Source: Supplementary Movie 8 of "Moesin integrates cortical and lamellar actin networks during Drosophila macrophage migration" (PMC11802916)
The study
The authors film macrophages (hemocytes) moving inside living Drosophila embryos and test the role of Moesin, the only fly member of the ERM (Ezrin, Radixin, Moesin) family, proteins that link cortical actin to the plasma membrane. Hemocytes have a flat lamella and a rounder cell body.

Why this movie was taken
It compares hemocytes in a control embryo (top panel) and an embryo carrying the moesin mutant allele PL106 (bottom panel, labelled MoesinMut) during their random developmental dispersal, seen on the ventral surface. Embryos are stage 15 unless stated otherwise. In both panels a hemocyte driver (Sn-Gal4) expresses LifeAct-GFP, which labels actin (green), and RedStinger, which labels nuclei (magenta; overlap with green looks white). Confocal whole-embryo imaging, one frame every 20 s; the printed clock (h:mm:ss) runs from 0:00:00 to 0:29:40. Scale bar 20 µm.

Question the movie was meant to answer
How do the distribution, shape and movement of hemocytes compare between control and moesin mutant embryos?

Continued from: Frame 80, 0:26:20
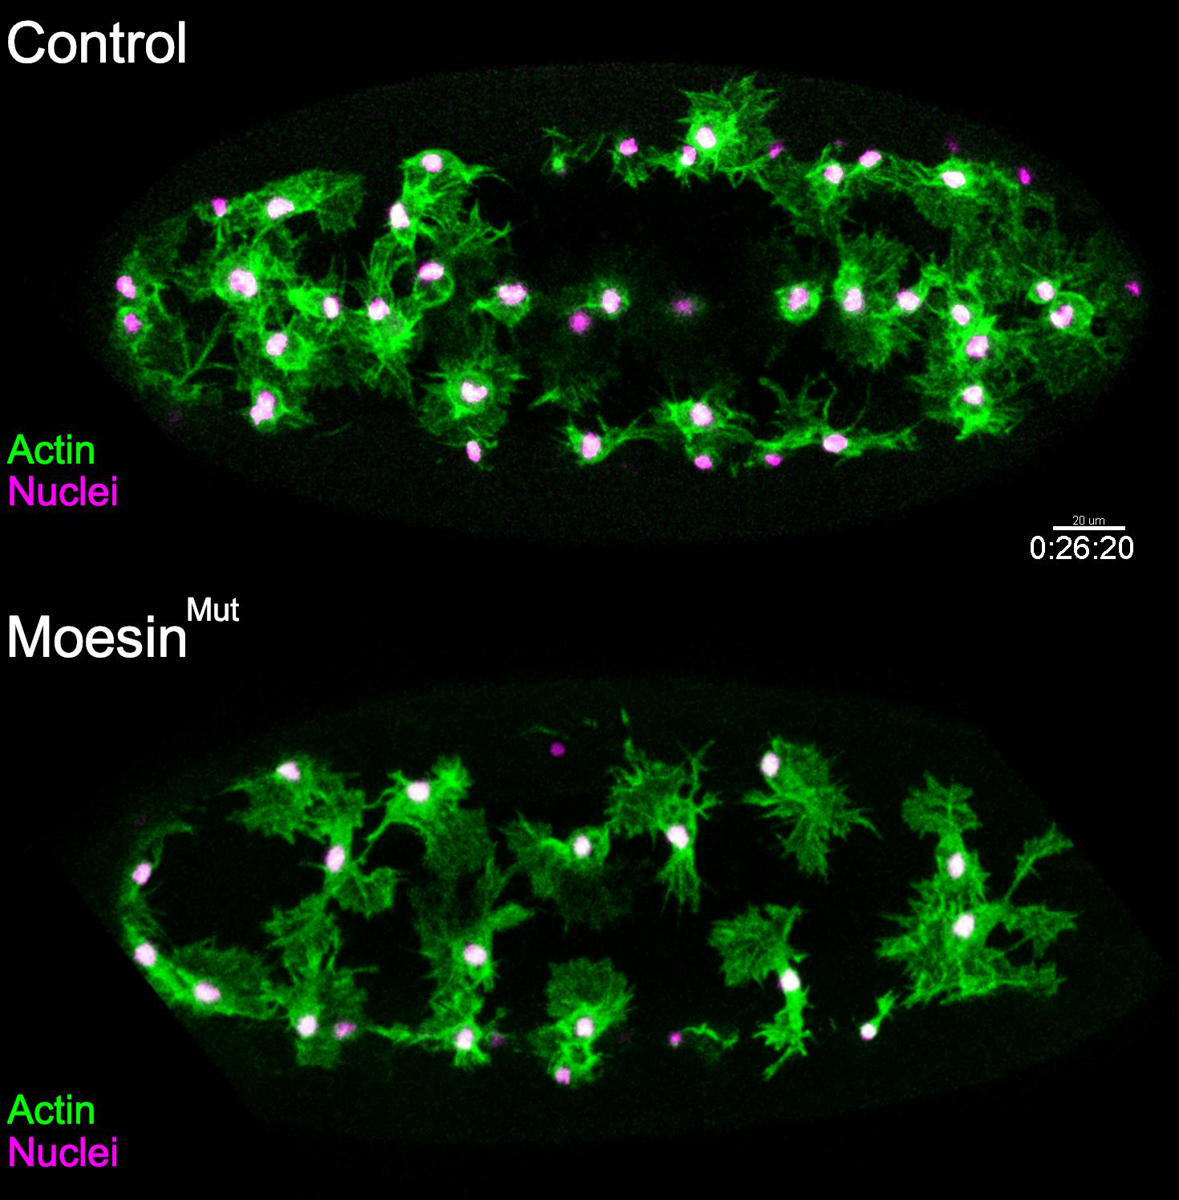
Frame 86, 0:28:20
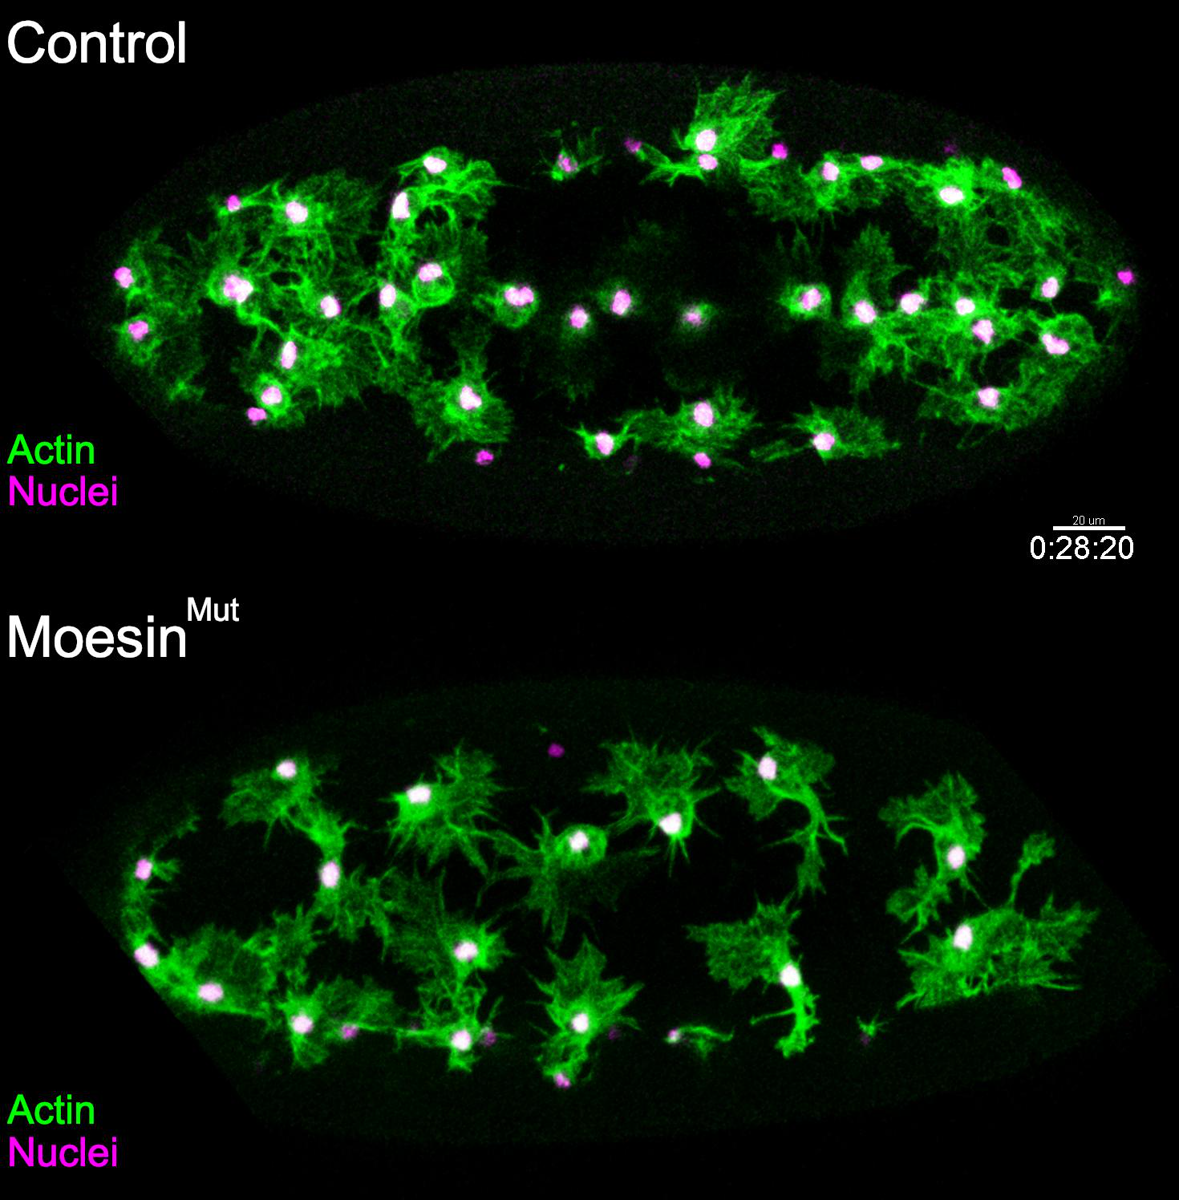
Recently gained contacts are being released in both embryos, with paired cell bodies moving modestly apart. In the control, the far-end cluster and flank cells that met in the last interval separate their nuclei by about 5 µm, and the dense actin between them gives way to a gap crossed by thin strands. Contact was short-lived, as in contact inhibition of locomotion. A neighbour moves about 8 µm toward the flank, mostly in the first minute. Another flank cell retracts its long arms and broadens with little travel, while central midline nuclei hold nearly still.

The mutant's far-end pair, which had drawn together, now disengages: shared lamella parts and the nuclei move about 3 µm each in opposite directions, compatible with recoil or repolarised crawling. Each cell reshapes its lamella separately. Two more central cells lose a broad shared lamella with almost still nuclei, and one flank fan narrows into a curved arm without advancing. Repulsion-like separation thus remains possible without normal Moesin, but lamellar turnover still often outpaces cell-body movement.

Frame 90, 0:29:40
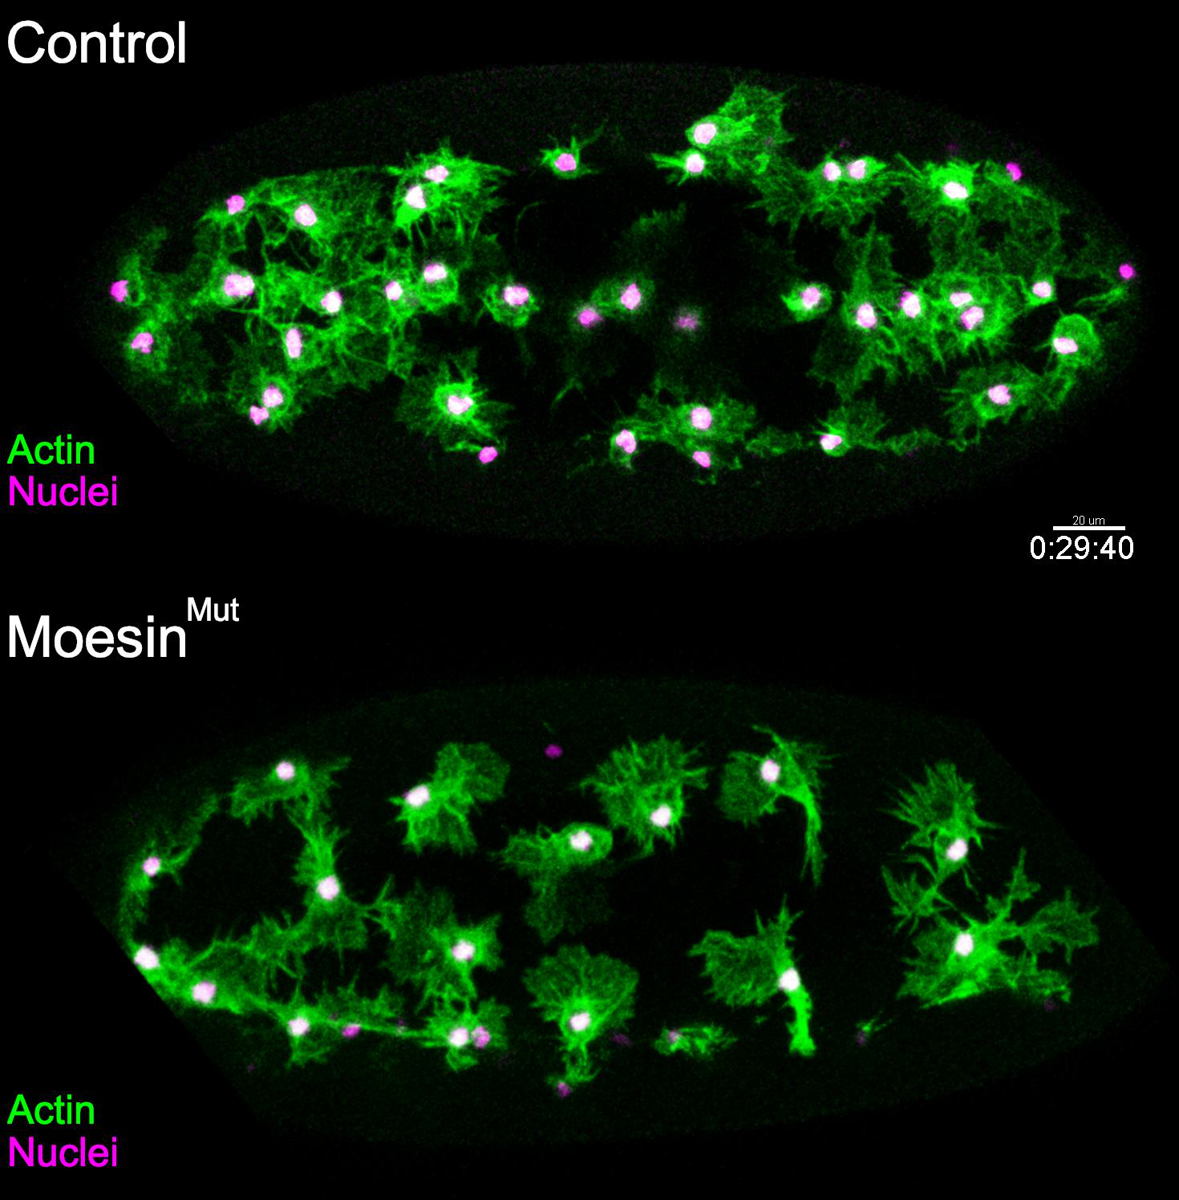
Control hemocytes keep parting and pairing by moving their cell bodies, while mutant cells mainly reshape. In the control, the far-end cluster and flank cell continue the separation seen last time: their nuclei part by another 5 µm or so and most of the strands between them vanish. On one flank, a hemocyte moves about 6 µm toward a neighbour, mostly early, while another turns part of its lamella into long arms reaching both ways. An opposite-flank pair closes by about 6 µm.

In the mutant, three cells smooth spiky lamellae into rounded fans with nuclei shifting 3 µm or less. The far-end pair parts by another 3 µm, yet its lamellae form thin new contacts, so last interval's disengagement was incomplete.

Over the whole movie, mutant hemocytes stay sparser, without a midline file, and more often swap shape without travelling: bright nuclei average about 1.4 µm/min, against 1.8 in the control. Weak coupling between cortex and membrane might uncouple lamella from cell body, but one embryo of each genotype leaves this unproven.

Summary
Hemocytes disperse by assembling actin in flat lamellae, pulling the cell body after them, and repeatedly making and breaking contacts with neighbours. At 0:00:00 control cells formed a midline file, two flank files and a dense head-end group. From 0:02:00 lamellae changed faster than nuclei moved. One pair parted by 0:05:20 while still tethered, and the tether vanished only near 0:06:40, without recoil. Cells departed toward the flanks and later moved along and back toward the midline. Contacts made by 0:26:20 were lost by 0:28:20. Control cells thus reshuffled, and the midline file became patchier without clearing.

Moesin mutant hemocytes were sparser from the start. They also spread, retracted, tethered and released, with some clear travel (about 14 µm by 0:02:00; approach along a tether, 0:15:20–0:16:40). More often lamellae reshaped around nearly still nuclei. Even the many-armed cell, which shifted only 1–3 µm in most intervals, crept about 25 µm by the end. Active Moesin links actin to membrane, but neither movement nor protrusion requires normal Moesin.

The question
The movie answers this partly. Distribution differs clearly in these two embryos: 41 bright nuclei against 21 at the start, 38 against 18 at the end, with median nearest-neighbour spacing of about 12–15 µm in the control and 25 µm in the mutant, which has no midline file. Shape differs moderately: mutant cells often present isolated, broad or jagged lamellae, with long arms or fans on opposite sides of one nucleus (0:06:40, 0:15:20, 0:22:20), whereas control cells more often show compact bodies and overlapping lamellae. Crowding could contribute. Movement differs modestly: tracked nuclei average about 1.8 µm/min in the control and 1.4 in the mutant, localisation jitter included, and 5-minute paths are no less straight. Among cells near the axis the speed difference is weaker. With one embryo each, unmatched density and possible stage differences, a migration defect is suggested, not shown.

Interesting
1. Several central control midline nuclei move slowly with faint, small lamellae, some ending only 8–9 µm from where they began. They may be confined, perhaps deeper beside the nerve cord, or partly out of focus. The slowness is clear, the reason is not. Depth-resolved tracking with a nerve-cord marker would test this.

2. A closed actin-rimmed compartment sits against one control trio nucleus almost from start to end and moves with it. Engulfed corpses fill such vacuoles in other embryonic macrophages (PMC7428013), so a phagosome is likely but unproven. A far-end mutant cell keeps a similar rim for much of the movie, so normal Moesin is probably not needed for it. Membrane and phagosome markers would test this; counts per cell would compare genotypes.

3. A straight mutant actin bridge between nuclei about 40 µm apart preceded one partner's approach (0:12:00–0:16:40), but release elsewhere brought little recoil. Other work measured raised tension between colliding hemocytes (PMC4398973). Here tethers may carry variable tension, or crawling may drive approach. The sequence is clear and the force is uncertain. Laser-cutting bridges while imaging myosin, in both genotypes, would test it.

